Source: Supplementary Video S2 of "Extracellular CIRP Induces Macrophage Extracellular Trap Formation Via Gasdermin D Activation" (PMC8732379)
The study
The authors add recombinant mouse CIRP (rmCIRP), a protein that acts as a danger signal when outside cells, to human THP-1 monocytic cells differentiated into macrophages with PMA. They ask whether the cells release DNA as extracellular traps, and test whether gasdermin D and caspase-1 are involved.

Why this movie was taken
It is a close-up of a few cells, used to follow individual cells over time; Figure 2A was made from it. In that figure cells received 1 µg/ml rmCIRP; the movie caption does not restate the dose. Three stacked panels show the same field: top, DIC (cell shape); middle, orange, SYTOX Orange, a DNA dye that does not cross intact membranes; bottom, red, SYTO Deep Red, which stains nuclear DNA. Frames are 15 min apart for 20 h; the printed clock is hours:minutes. Scale bar 10 µm according to the movie caption (the Figure 2A legend gives 20 µm).

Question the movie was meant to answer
Do cell shape, membrane permeability and the extent of DNA staining change after rmCIRP, and if so when and how?

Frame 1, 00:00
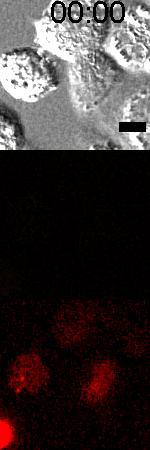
These PMA-differentiated THP-1 macrophages are adherent innate immune cells that sense danger signals through surface receptors. In other studies, extracellular CIRP acts through TLR4, among other receptors, to drive inflammatory signalling. Strong activation can engage caspase-1, which cleaves gasdermin D; its N-terminal fragment forms plasma-membrane pores, and larger ruptures may follow. Trap formation also requires chromatin to decondense and escape the nucleus and the cell. The experiment asks whether rmCIRP pushes macrophages along this route, and in what order shape, permeability and DNA distribution change.

At the start the macrophages still exclude SYTOX Orange: the signal is essentially absent, so their plasma membranes are intact to the dye and no exposed extracellular DNA is detectable. DIC shows some cells flattened and spread against their neighbours, while one is rounder and coarsely granular, a mix that PMA-differentiated cultures commonly show. SYTO Deep Red, which enters living cells, labels compact patches within individual cells, consistent with DNA confined to nuclei. One cell at the field's edge stains far more strongly yet stays SYTOX-dark; it may have condensed chromatin or greater dye uptake, perhaps an already stressed cell, but one frame cannot decide. This is the baseline for judging later change.

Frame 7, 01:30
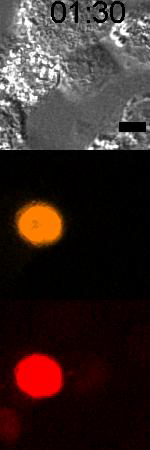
The round, granular macrophage abruptly loses its plasma-membrane barrier: it excludes SYTOX Orange through 01:15, then its DNA stains intensely at 01:30. Over the same 15 minutes its crisp, raised outline gives way to a flatter, ill-defined granular body, as expected if the cell swells and loses volume control. Gasdermin D pores followed by rupture could produce this lytic change, but SYTOX entry does not identify the route, and this cell was already round at the start.

SYTO Deep Red also jumps from faint and speckled to a smooth, saturated disc matching the SYTOX area, probably because the dye now reaches DNA freely or the chromatin has loosened; bleed-through is possible. The DNA remains a compact body within the cell, so permeabilization is visible but trap release is not.

The neighbours still exclude SYTOX. Their simultaneous SYTO dimming suggests display rescaling, so my earlier reading of the edge cell as condensed or stressed is less secure.

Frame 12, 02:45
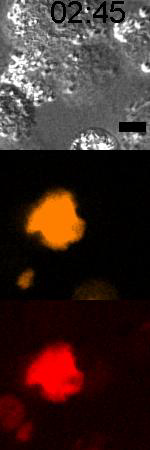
The permeabilized macrophage's DNA now breaks out of its compact shape, about an hour after the membrane barrier failed. From 01:30 to 02:15 the nucleus stays round, loses about a third of its projected area and becomes sharper-edged, which argues against my suggestion that chromatin was already loosening at 01:30. Over the same time it slides about 5 µm (taking the bar as 10 µm) out to one side of the granular cell body, which stays put, so it has probably lost its cytoskeletal anchorage. It turns angular at 02:30, and by 02:45 its area has jumped by nearly 80% into a lobed, soft-edged mass in both DNA dyes. The lag suggests that a nuclear envelope or lamina still held the chromatin, then gave way and let it decondense outward; neither is labelled. The mass now reaches toward a spread, low-contrast macrophage that has lain alongside since 00:00 and still excludes SYTOX; a clear extracellular trap is not yet resolved.

A rounded macrophage at the lower edge gains weak, cell-wide SYTOX signal at 02:30, possibly early leakiness or autofluorescence. The small body stained by both dyes since 01:45 is probably a DNA-containing fragment; the adjacent nucleus still excludes SYTOX.

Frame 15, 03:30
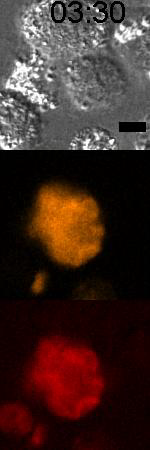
The permeabilized macrophage's chromatin keeps unfolding, but more slowly after its first burst: its area grows by about 30% in the first 15 minutes and then by roughly 15% per interval, so by 03:30 it covers about 1.7 times its 02:45 area. Both DNA dyes fade from saturation to a mottled haze as it enlarges. From 03:15, when little is still saturated, total SYTOX signal stays almost constant while the area keeps growing, and the small DNA fragment roughly holds its signal. Thinning of a fixed amount of DNA therefore fits better than bleaching; histone modification or proteolysis could drive the loosening, but neither is visible.

The spread is uneven. On the side away from the bright granular remnant, the chromatin runs onto the low-contrast macrophage that has been its neighbour from the start. That cell's nucleus was SYTOX-dark through 02:45; by 03:30 a dim sheet with a fairly sharp rim covers much of its position, while DIC shows the cell becoming rounder. The stain is continuous with the spreading lobe and forms no new compact nucleus, so DNA lying over or under an intact cell is likelier than a second permeabilization, though one focal plane cannot prove it.

The lower-edge macrophage's weak SYTOX signal does not rise, which weakens the case for progressive leakage.

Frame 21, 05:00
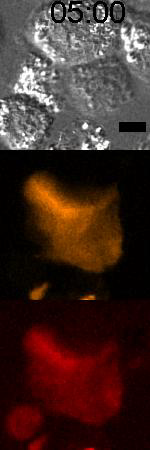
The loosened chromatin now seems to be shaped by living neighbours as much as by its own unfolding. From 03:45 its upper side brightens into a band with faint haze beyond. The haze partly retreats, and by 04:30 the band has a concave edge that follows the lower border of the large spread macrophage above, with horns along that cell's flanks by 05:00. The band lies on and just inside this border, and haze runs several micrometres farther over the cell's footprint, so the macrophage is not simply pushing DNA ahead of its margin. DNA probably sticks to or is trapped against the cell surface there, while the rest keeps thinning: total SYTOX signal is unchanged as the area grows. Such deformability suggests no rigid nuclear shell remains.

The DNA also covers most of the low-contrast macrophage and reaches past it, strengthening the case for extracellular spread, though one focal plane cannot show whether it lies above or below the cells. The macrophage above and the nearby round nucleus show no compact SYTOX-positive nucleus, so permeabilization has not visibly spread to them.

The lower-edge macrophage loses its round outline and weak SYTOX haze. Bright DNA-positive bodies appear near it from 04:15; one drifts away as a fragment, while another, within the cell by 04:30, may be its own nucleus.

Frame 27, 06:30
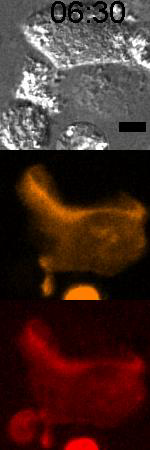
A second macrophage, at the lower edge, has also lost its membrane barrier: a saturated, smooth-edged DNA body stained by both dyes emerges inside its round DIC outline. A compact SYTOX spot was already there at 04:30, so one of the bodies I could not assign was probably its nucleus. Its visible area grows mainly because the rounded nucleus slides inward, into view: its edge curvature barely changes while the cell outline stays put. So far its DNA stays compact, like the first cell's after permeabilization, and like that nucleus it shifts within the dead cell.

The first cell's chromatin still yields to its living neighbours. As the macrophage above broadens and its lower margin straightens, the thin right-hand DNA horn, tallest at 05:15, sinks back by 06:15 and the DNA gathers into a narrow band along that margin. The left lobe extends up its flank, and a lower tail reaches the small fragment. Small foci from 05:45 suggest uneven loosening.

The low-contrast macrophage spreads and the main DNA lobe widens with it, its rim following that cell's border, as if the DNA sheet were attached to the cell. The adjacent left-hand nucleus still excludes SYTOX.

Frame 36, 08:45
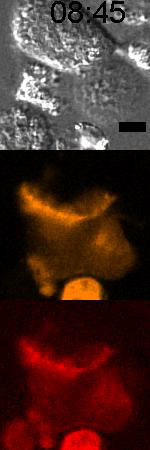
The living macrophage above now appears to carry the loosened DNA with it. Its right side withdraws and its straight lower border becomes convex, while the chromatin band bends into the same curve and its right tip moves inward. Pushing alone should not make DNA follow a retreating edge, so adhesion to the cell surface gains support, though elastic recoil could contribute. The left horn shortens by 07:30 and then partly regrows along the flank. Faint SYTOX haze crosses the cell's footprint without a compact bright nucleus, so some DNA probably lies over or under a still-intact macrophage, which favours extracellular spread at this edge; uptake cannot be excluded.

The remaining right lobe narrows but stays smooth-edged. A focus forms in it from 07:15 and remains at 08:45, about twice as bright as the lobe around it, over the granular centre of the low-contrast macrophage. That cell may be drawing DNA together on its surface, or taking some up.

The second permeabilized cell's nucleus has slid farther toward its cell outline without widening; its DNA remains compact, though it now looks mottled. The first cell's DNA was spreading within about 75 minutes, so permeabilization does not set a fixed delay. The left-hand macrophage flattens and still excludes SYTOX.

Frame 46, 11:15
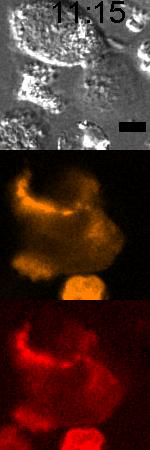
The loosened DNA is now mostly being rearranged rather than spreading further: the first cell's main lobe stops growing and its outer tip draws in slightly. Along the upper macrophage, the DNA band breaks into foci by 10:30, then most of it merges into a thick crescent up the left flank by 11:15. Because the beading reverses, local bunching by the moving cell surface is more likely than lasting recondensation. Haze spreads over the right of this cell's footprint, still without a compact SYTOX-bright nucleus, so overlying or underlying DNA remains the best reading; uptake is possible.

The lower tail and small fragment become one broad, soft patch that extends along the left-hand macrophage's border from about 10:00. That neighbour, still SYTOX-dark, may be drawing out the DNA, so I should no longer treat the fragment as a stable separate body.

The second permeabilized cell's DNA stays compact and mottled nearly five hours after it was clearly SYTOX-positive, so lost membrane integrity does not promptly lead to chromatin spread.

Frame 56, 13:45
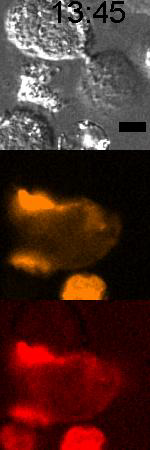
The upper macrophage gathers the loosened DNA off its own surface. From 11:45 to 13:15 the haze over its footprint narrows and shifts toward the thick crescent, feeding a bright focus at the cell's lower margin. The flank horn shortens meanwhile, and by 13:45 crescent and focus have fused into one dense clump. Both dyes concentrate there while the total SYTOX signal of the spread DNA falls only slightly, so this looks like mechanical packing of existing DNA. Actin-driven rearward flow of the cell surface, which clears bound material in other motile cells, is a plausible motor; cell rounding or elastic recoil could also contribute. With the haze gone, the footprint is SYTOX-dark, confirming an intact cell beneath and making substantial uptake less likely.

The lower patch similarly narrows and brightens beside the left-hand macrophage, which becomes rounder and stays SYTOX-dark.

The low-contrast macrophage becomes better defined in DIC and now extends beyond the DNA lobe's tip, so it is moving out from under the DNA sheet, or the sheet is sliding off it; the focus over its centre weakens. The second permeabilized cell's DNA now abuts its cell outline but stays bounded.

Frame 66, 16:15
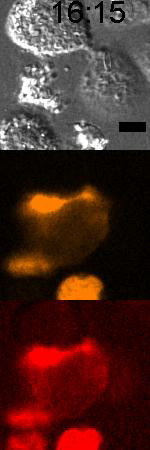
The loosened DNA is now under tension between living cells rather than spreading. The clump beneath the upper macrophage rounds up by 14:15, then slides along that cell's lower margin. From 15:00 the loose band beside it tightens into a smooth concave cord, ending in a new focus where this macrophage touches the low-contrast cell. Adhesion and traction there probably stretch the chromatin, though elastic recoil could help.

The right lobe loses its projecting tip mainly between 14:30 and 15:00 and draws in further by 16:15, while the low-contrast cell changes texture and spreads beyond it. The part of this cell now free of overlying DNA is SYTOX-dark, and it keeps remodelling, so it is most likely a living macrophage with an intact membrane.

The second permeabilized cell keeps its round outline, fainter in places by 16:15, around granular debris. Its DNA fills the space up to that outline on the exposed side and stays bounded, so loss of the membrane's barrier function alone does not release it; a persistent nuclear envelope, tightly packed chromatin or the remaining cell cortex may hold it.

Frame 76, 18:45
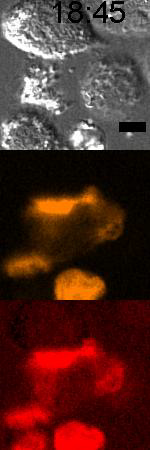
The low-contrast cell now reshapes the first cell's DNA in turn. As it shifts away from the remnant and rounds up, a focus forms on the DNA lobe's smooth outer rim by 17:00, opens into a small mesh by 17:30, and by 18:45 is a rounded patch with dark gaps over that cell, beyond the lobe's former edge. The lobe's lower margin meanwhile straightens, as if the DNA were being drawn toward an attachment. The cell probably gathers DNA on its surface, the gaps marking folds or membrane protrusions; uptake into vesicles is possible. It shows no saturated SYTOX-positive nucleus, supporting a living macrophage.

Beneath the upper macrophage, the clump lengthens along the margin and the thin cord shortens, so tension there is probably easing.

The second permeabilized cell's DNA enlarges around 18:00, its rounded edge widening by roughly a tenth as its staining dims and becomes less saturated, while the cell outline moves little. That fits modest late swelling of the chromatin, yet it stays bounded.

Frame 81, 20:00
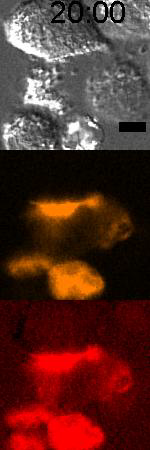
The low-contrast cell now carries its patch of captured DNA with it. As it edges further from the remnant, the patch travels outward about 2 to 3 µm, and its dark gaps keep rearranging between rings and meshes from one frame to the next, with no lasting form. DIC shows the cell's surface texture changing from frame to frame, so active folds or vesicles probably mould the DNA; uptake remains possible. The upper macrophage draws out its lower right corner, while the clump beneath flattens along the straightening margin.

The second permeabilized cell's DNA shows more of itself as its granular remnant shifts too, favouring displacement over further swelling. It meets the lower patch by 20:00, but its mottled, bounded shape gives no evidence of spilling.

Over 20 hours, only one of two permeabilized cells clearly spread its DNA: shape and membrane failed together, chromatin spread about an hour later, and apparently living neighbours then remodelled it. Without an untreated control or gasdermin readout here, the movie cannot assign the cause.

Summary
Macrophages keep DNA behind two barriers, the nuclear envelope and the plasma membrane; trap release requires loosened chromatin to pass both. At 00:00 all visible cells exclude SYTOX Orange. By 01:30 one round, granular macrophage has abruptly lost membrane integrity and its raised outline. Its nucleus first shrinks and slides about 5 µm to one side of the cell body by 02:15, still compact. The DNA then turns angular at 02:30, jumps in area by 02:45 and reaches about 1.7 times that area by 03:30, dimming while its total signal soon stays constant, so a fixed amount of DNA is thinning. It spreads onto two neighbours. The upper macrophage bends it into a band along its own margin (05:00 to 08:45), packs it into a clump (13:45) and stretches it (16:15). The low-contrast macrophage, present beside the dying cell from 00:00 and most likely alive, gathers a DNA focus over its centre (07:15 to about 13:00) and later carries off a patch (17:00 to 20:00). A second macrophage shows a compact SYTOX-positive spot by 04:30 and is clearly permeable by 06:30; its nucleus slides out to the cell outline and swells modestly near 18:00, but its DNA remains bounded to 20:00. Gasdermin D pores could explain the permeability, but the movie does not show the route.

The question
Partly answered. Shape, permeability and DNA extent all change after rmCIRP, but not together. Shape and membrane barrier fail within one 15-minute interval (01:15 to 01:30); DNA spreads about an hour later (02:30 to 03:30). DNA reaching over the upper macrophage's footprint (from about 05:00), then being cleared from it to leave a SYTOX-dark cell (13:45), is the best evidence for extracellular spread, though one focal plane cannot prove it. The second cell (06:30 to 20:00) shows permeability without clear spreading. This close-up has two dying cells and no untreated control. In the paper's wide-field companion movie, the untreated field keeps fewer than ten bright SYTOX bodies over 20 hours, while the rmCIRP field rises from about 4 to about 60 by 06:00 and about 70 at the end. That supports a link with rmCIRP, although the treated field is more crowded and is one field. Without a gasdermin D or caspase-1 readout, the pathway stays open.

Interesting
1. Permeabilization and chromatin spread are separable: one cell began to spread its DNA about an hour after permeabilization, the other did not in over 13 hours. In neutrophils, chromatin swelling breaks the nuclear envelope before the plasma membrane ruptures (PMC6138659); here the first cell lost its plasma-membrane barrier first. Retention of nuclear material in pyroptotic corpses has been reported over 3 hours (PMC10611922), which resembles the second cell. A second step may be needed: lamina breakdown, histone modification, or gasdermin D pores in the nuclear envelope, reported in living eCIRP-treated THP-1 macrophages (PMC12350110). The two outcomes are fairly clear, the mechanism is a guess. Test: image lamin, a membrane dye and citrullinated histone together in many cells, with protease or PAD4 inhibitors.

2. Neighbouring macrophages appear to gather and pull released DNA, which could limit or redistribute traps. Movement with the cells is well supported; active force is probable, with elastic recoil the alternative. Test: 3D imaging with membrane and actin labels, blocking actin or myosin after release, and adding DNase.

3. The patch with shifting dark gaps on the low-contrast cell (17:30 to 20:00) could be DNA around surface folds or early uptake. Confidence is low. Test: confocal imaging with lysosome markers, then DNase to remove surface DNA and uptake inhibitors.

